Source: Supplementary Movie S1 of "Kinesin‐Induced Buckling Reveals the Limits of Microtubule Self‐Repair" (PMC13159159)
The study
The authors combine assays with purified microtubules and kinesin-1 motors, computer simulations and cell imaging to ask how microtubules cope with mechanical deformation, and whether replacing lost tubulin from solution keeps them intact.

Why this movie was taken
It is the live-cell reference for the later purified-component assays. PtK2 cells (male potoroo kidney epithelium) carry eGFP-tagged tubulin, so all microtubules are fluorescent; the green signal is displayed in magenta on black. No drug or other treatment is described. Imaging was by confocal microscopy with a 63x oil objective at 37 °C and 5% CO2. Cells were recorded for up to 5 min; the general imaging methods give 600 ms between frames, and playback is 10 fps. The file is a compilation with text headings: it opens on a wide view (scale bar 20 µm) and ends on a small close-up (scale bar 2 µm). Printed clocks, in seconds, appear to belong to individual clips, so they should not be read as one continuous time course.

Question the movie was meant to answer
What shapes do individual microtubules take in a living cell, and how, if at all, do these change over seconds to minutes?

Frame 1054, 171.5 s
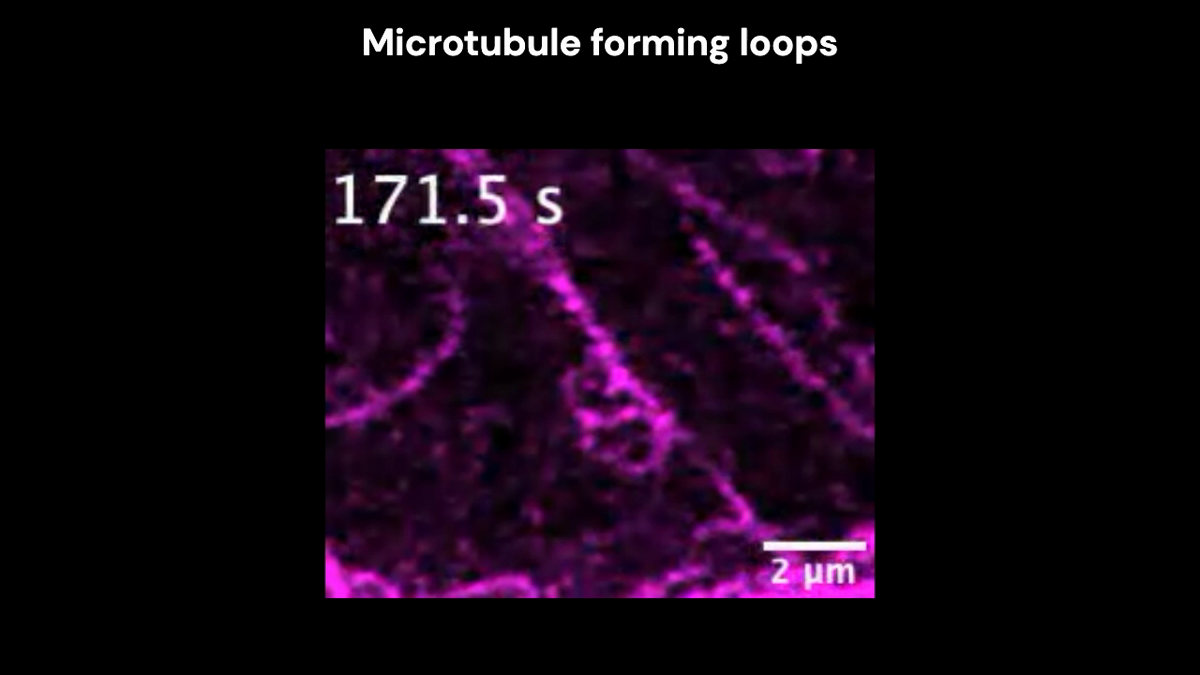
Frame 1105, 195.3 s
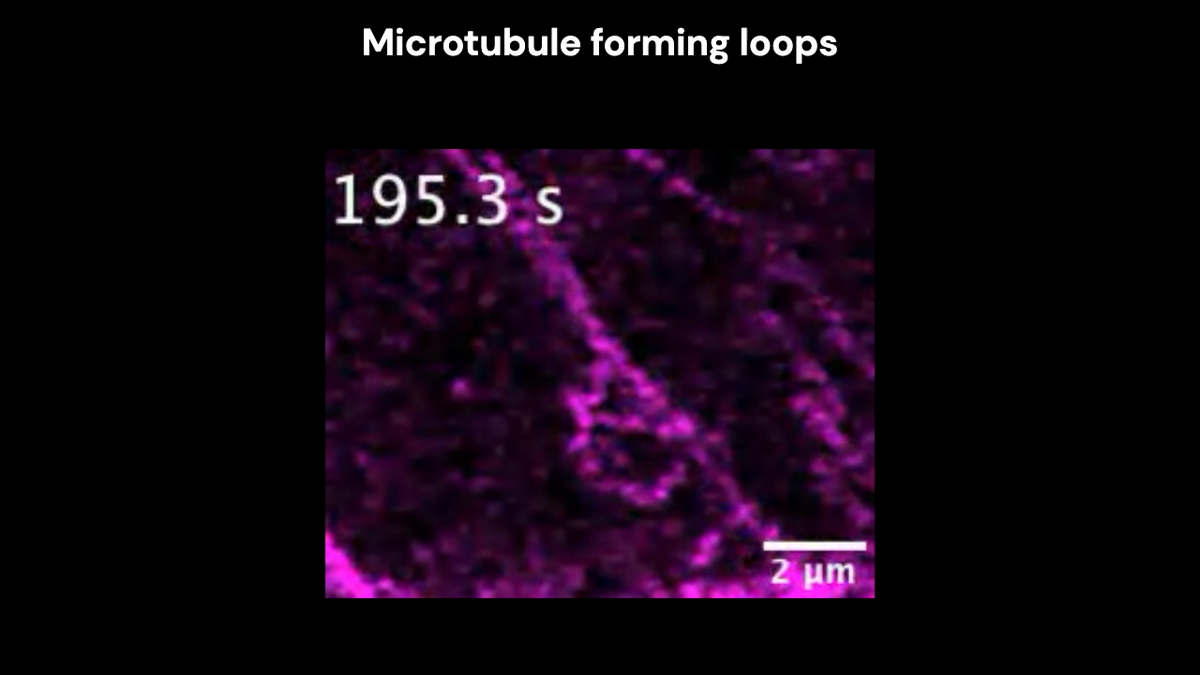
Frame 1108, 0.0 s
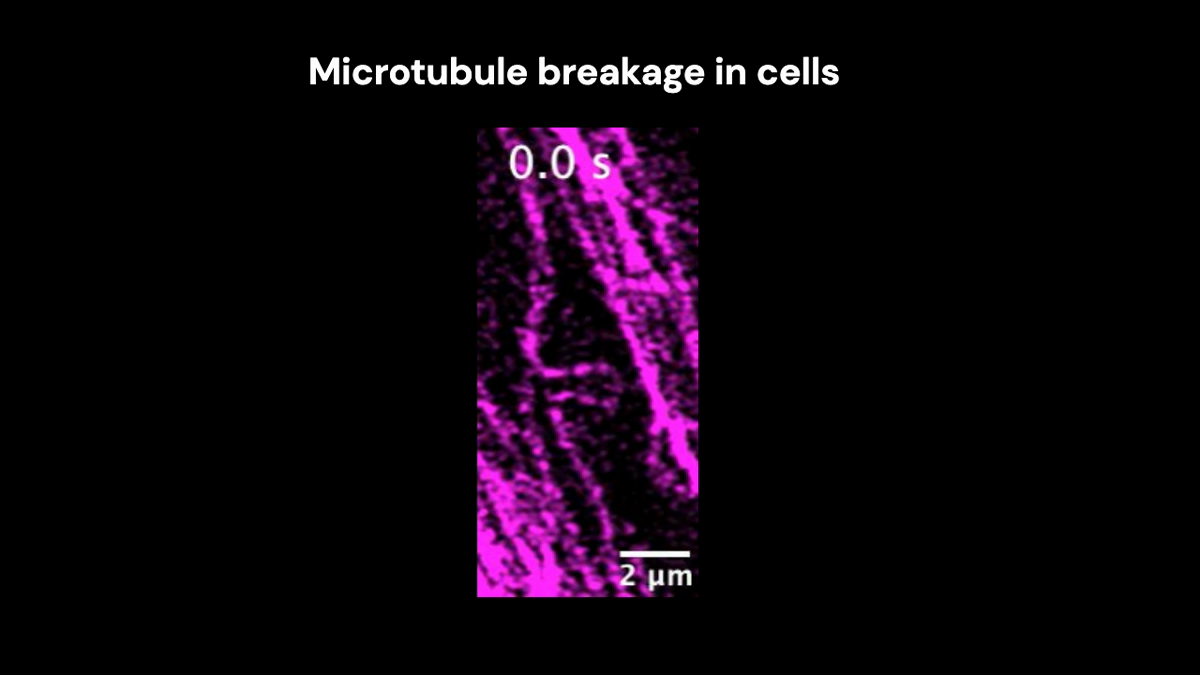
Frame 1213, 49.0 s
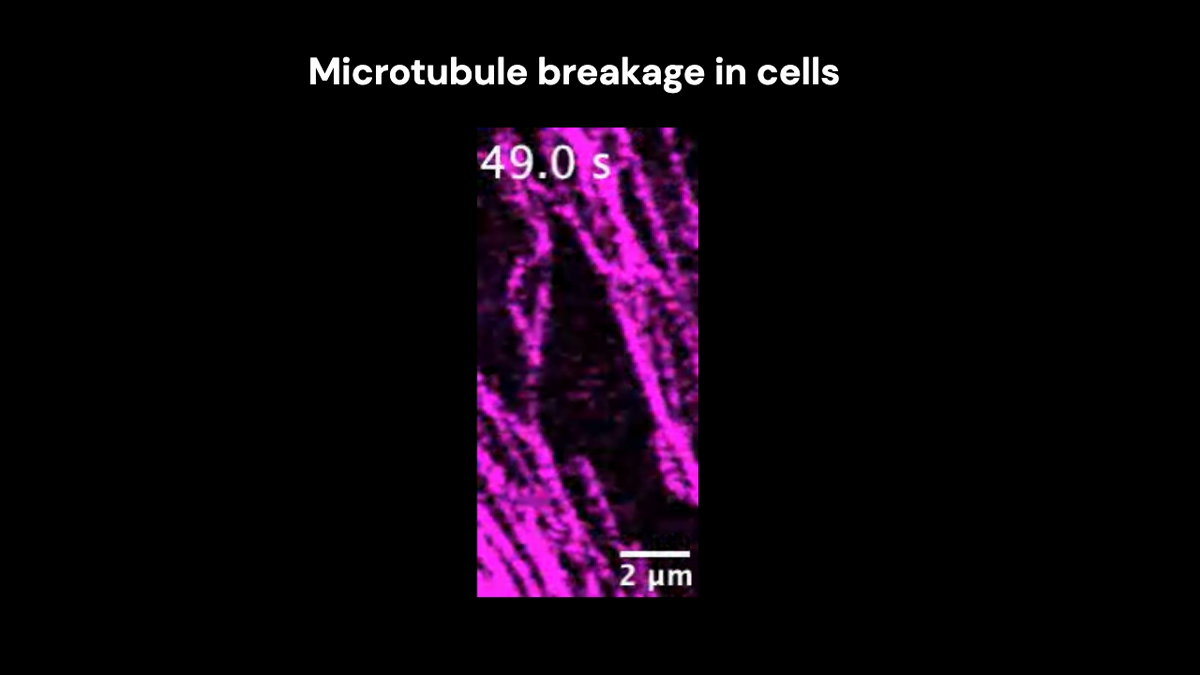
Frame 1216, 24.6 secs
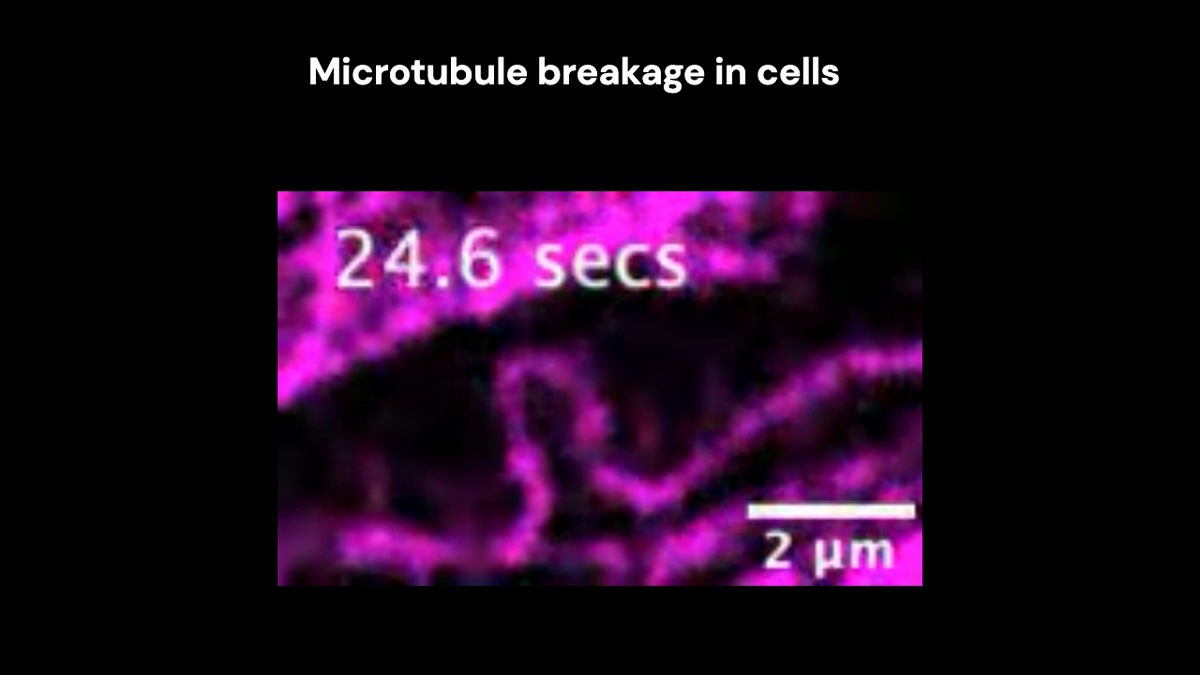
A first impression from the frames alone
A curved neighbour keeps its arc while its distal part is lost. Seen: between 164.5 and 171.5 s the distal part of this arc fades, yet the remaining few micrometres keep nearly the same path. The end then retreats about 1.5 µm by 176 s and the rest is gone by 180 s. Inference: if compression between two end anchors held the arc, losing one end should let it straighten. Holding the curve means support along the length (elastic cytoplasm, crosslinks, actin) or set-in lattice curvature. This separates distributed support from end-loading within one filament, and the notes used the event only to measure shrinkage.

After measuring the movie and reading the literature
A shrinking curved microtubule keeps its curve
In one living kidney cell, one curved microtubule shortened from one end over about ten seconds while what remained kept nearly the same bent path, to within about a tenth of a micrometre, though a slight straightening cannot be excluded and the cause is untested.

This rests on one microtubule in one cell, and nothing here tests what holds it. A microtubule curved only because its ends are pushed together should straighten when one end is lost. The first reader noticed one in the loop clip that seems not to.

The pixels support the observation. The arc turns through about 95° over 5 µm. Its upper end enters view at about 168.7 s and retreats along the arc, at roughly 0.4 µm/s by the printed clock, until nothing is left at 181 s. Meanwhile 25 of 27 bins, each 0.6 µm long, lie within 0.08 µm of the earlier path; the worst is 0.11 µm off. The same measurement sees offsets of 0.4-0.5 µm earlier in the clip, and drift at the lower edge is small. Against perfect retention, 20 of 27 deviations fall on the straightening side, and turn angle is lower than before in three frames, most at 174.3 s (32° against 52 ± 7°). "Nearly the same path" is fair; "no relaxation" is not.

The history adds more. The filament grew in almost straight at 72-93 s, paused, and curved to 37-56° by 125 s while an end was still visible. Compression against the later, off-clip end was therefore not needed to make the bend, and the curve was probably not built in at polymerisation. I cannot see the other end, or whether the visible end was bound to something dark.

Does this demand elastic support? No. In an elastic-filament simulation with side friction alone, drag of 20-56 pN·s/µm² allows movement of up to 0.27-0.34 µm, more than seen; 200-400 allows 0.10-0.16 µm and 1000 about 0.05 µm. Published work tabulates 20-1000 and uses 56. Strong friction within that range can hold the curve for these seconds, although the published working value would be too low under my assumed rigidity, clamp and zero end force. End-loading with negligible side resistance is disfavoured; friction, elastic attachment and continuing motor forces are not separated. Clip clocks disagree with Fig. 2b.

Fig. 1, Fig. 2, Fig. S3 and the text passages read do not show or discuss this filament. The nearest paper opened already describes bending of free-ended microtubules and friction preserving shape in LLC-PK1 cells; only the path during shrinkage is added. In fibroblasts, local curvature changes little with vimentin or actin perturbation, so the suggested test may be unclear. No other movie can repeat it; two breakage clips look compatible by eye. I score it as one real example of a known kind.

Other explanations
(1) End-loading with negligible side resistance: at drag 1 pN·s/µm² the simulated near-tip region leaves the path by about 0.2-0.6 µm when the tip is at 165-215 px, not seen. Below about 2.6 µm remaining length the prediction is 0.08 µm or less, so those frames do not discriminate. Unlikely (5%).
(2) Static elastic support or fixed crosslinks, the first reader's main proposal: fits the retreat; but the same filament moved sideways about 0.4 µm in 25-30 s, so support is at least movable, and the hint of relaxation slightly favours friction. About 25 of the 70%, against 45 for friction-like.
(3) Set-in lattice curvature: the same first 3 µm was nearly straight at 72-93 s and curved later, against curvature built in at polymerisation, assuming it was one filament throughout; later lattice remodelling is not excluded (10%).
(4) Continuing active forces (dynein, flow) holding the bend: not excluded (12%).
(5) Focus loss or an attached out-of-focus end: stepwise edge and final complete loss argue against (3%).

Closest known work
Nearest, opened: PMC4790857 (Transient Pinning and Pulling, LLC-PK1 cells). Same: bends form in freely growing microtubules without a pinned plus end; lateral friction over long segments preserves shape; bends near the tip leave a lasting new direction. Differs: its bends relax in seconds to tens of seconds after unpinning, and the passages read contain no measurement of a curved filament's path during shrinkage. What is left as new is only that single measurement.
PMC11697242 (opened by passages): microtubule local curvature in mouse fibroblasts is little changed by loss of vimentin or actin perturbation, which weakens the proposed disruption test; it also cites Brangwynne et al. 2006 for elastic surroundings. Differs: static, population averages.
Brangwynne 2006 (tried as PMC2064060, an id from memory; not in the open collection) and laser-severing work on dynein and microtubule mechanics (recalled; not found) are leads only, and could contain the result.
PMC9719553 (listing only): breaking rate against curvature; different question.

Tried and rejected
Automatic step fit of the tip failed while the tip was above about 200 px. An unsigned nearest-distance readout of the simulation was replaced by signed normal offsets in matching bins. An apparent outward tip at 174.3 s looked like straightening by eye; by offset it is -0.04 µm, z -0.7, but by turn angle it is 32° against 52 ± 7°, so the two measures disagree and slight straightening stays open. Right-region drift (2-5 px) was not used because the crop contains the coil. The persisting-bend clip has curved growing tips but no clean shrinkage I could measure. My first draft miscounted the bins (26; the correct number is 27).

